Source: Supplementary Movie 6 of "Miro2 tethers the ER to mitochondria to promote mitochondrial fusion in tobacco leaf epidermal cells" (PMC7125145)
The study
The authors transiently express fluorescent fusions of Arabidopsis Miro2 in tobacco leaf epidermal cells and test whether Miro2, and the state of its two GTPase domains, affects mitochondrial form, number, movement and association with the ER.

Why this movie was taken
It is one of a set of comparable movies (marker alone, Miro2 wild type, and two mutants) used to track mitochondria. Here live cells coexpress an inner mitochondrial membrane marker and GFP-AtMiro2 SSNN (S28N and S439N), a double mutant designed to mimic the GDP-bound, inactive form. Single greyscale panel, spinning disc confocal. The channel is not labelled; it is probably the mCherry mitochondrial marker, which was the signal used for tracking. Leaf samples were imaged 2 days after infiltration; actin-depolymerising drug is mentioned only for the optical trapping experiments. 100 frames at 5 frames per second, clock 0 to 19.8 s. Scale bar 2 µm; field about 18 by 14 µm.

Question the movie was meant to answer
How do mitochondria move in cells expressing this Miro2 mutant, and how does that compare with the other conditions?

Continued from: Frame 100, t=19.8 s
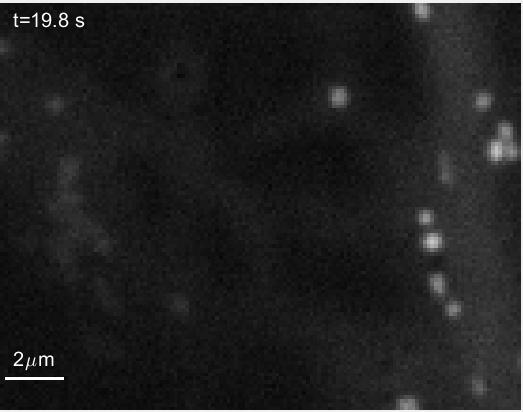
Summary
In plant cells, myosin XI motors and the streaming they drive generally carry mitochondria along actin bundles. Local tethering or lack of a track probably explains the pauses, though no motor, actin or ER is visible here. Despite the Miro2 mutant, mitochondria in this cell ran in opposite directions on the two sides of the dark, probably vacuolar, region, mostly at 1–6 µm/s with bursts near 7–8.

Early on, a file of mitochondria streamed past an almost stationary bright chain (0.6–2 s). Apparent long bodies repeatedly resolved into separate mitochondria when they slowed (2 s, 3.6 s). The chain curled, loosened at about 4.8–6 s, shed a lobe at about 6.4 s, drew out by 8 s and left as a linked body about 2.6 µm long (9.2–11.6 s). The original route then nearly emptied, while the opposite column kept pausing and restarting. A mitochondrion that had crept only about 0.6 µm in 12.8 s then left. Near 17 s a late traveller ran past the stationary group, which shifted with it and strung out; one member was clear of the rest by the end. The solitary mitochondrion only wandered about 0.4 µm.

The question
The movie answers it partly. It clearly shows that mitochondria in this cell still make fast, directed, stop-and-go runs beside held neighbours: compare 0–2 s (file and chain), 4.2–4.8 s (cluster and round neighbour), 9.2–11.6 s (chain's departure) and 13–14.2 s (late release). The mutant therefore does not abolish transport here.

In the sister movies, linked frame to frame in the same way, about 14% of steps exceed 2 µm/s with marker alone, 1% with wild-type Miro2, 7% with the other mutant and 18% here. That is one cell each, so it compares cells rather than constructs; whether the mutant changes movement needs tracking across many cells. Nor does one channel show how much mutant each mitochondrion carries, and endogenous Miro may contribute. Exposure smear and focus changes also limit shape and speed estimates.

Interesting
Neighbouring mitochondria about 1 µm apart behave oppositely (1 s, 4.2 s), which argues against uniform streaming. Individual motor engagement, separate tracks, or narrow currents along single bundles could each do this. In tobacco leaves, inert tracer bodies move at mean speeds like those of mitochondria, which favours carriage by streaming (PMC4591342), though perturbing one organelle's motors does not consistently affect the others (PMC13680970). I am fairly confident of the behaviour, less of the cause. Imaging mitochondria with actin and tracers in the same cell, with and without myosin inhibition, would separate these.

Long holds end, or held bodies lurch, as another mitochondrion passes (13 s, 17 s, 17.8 s). Passing flow might break a tether or bring a track within reach. Reversibility is clear, but the link to passers rests on a few events. Longer movies with ER and actin markers could test whether releases follow passes more often than chance, and optical tweezers could measure tether strength.

The bright chain folds, unfurls and stays linked through fast runs (3.2–11.6 s), yet sheds a lobe at 6.4 s, which then joins the elongated mitochondrion beside it by about 7 s. It may be a tubular mitochondrion, possibly dividing and fusing, or adhering individuals. I lean slightly toward tubular. Photoactivating matrix GFP in one lobe, with outer-membrane super-resolution, would show whether the contents are shared.

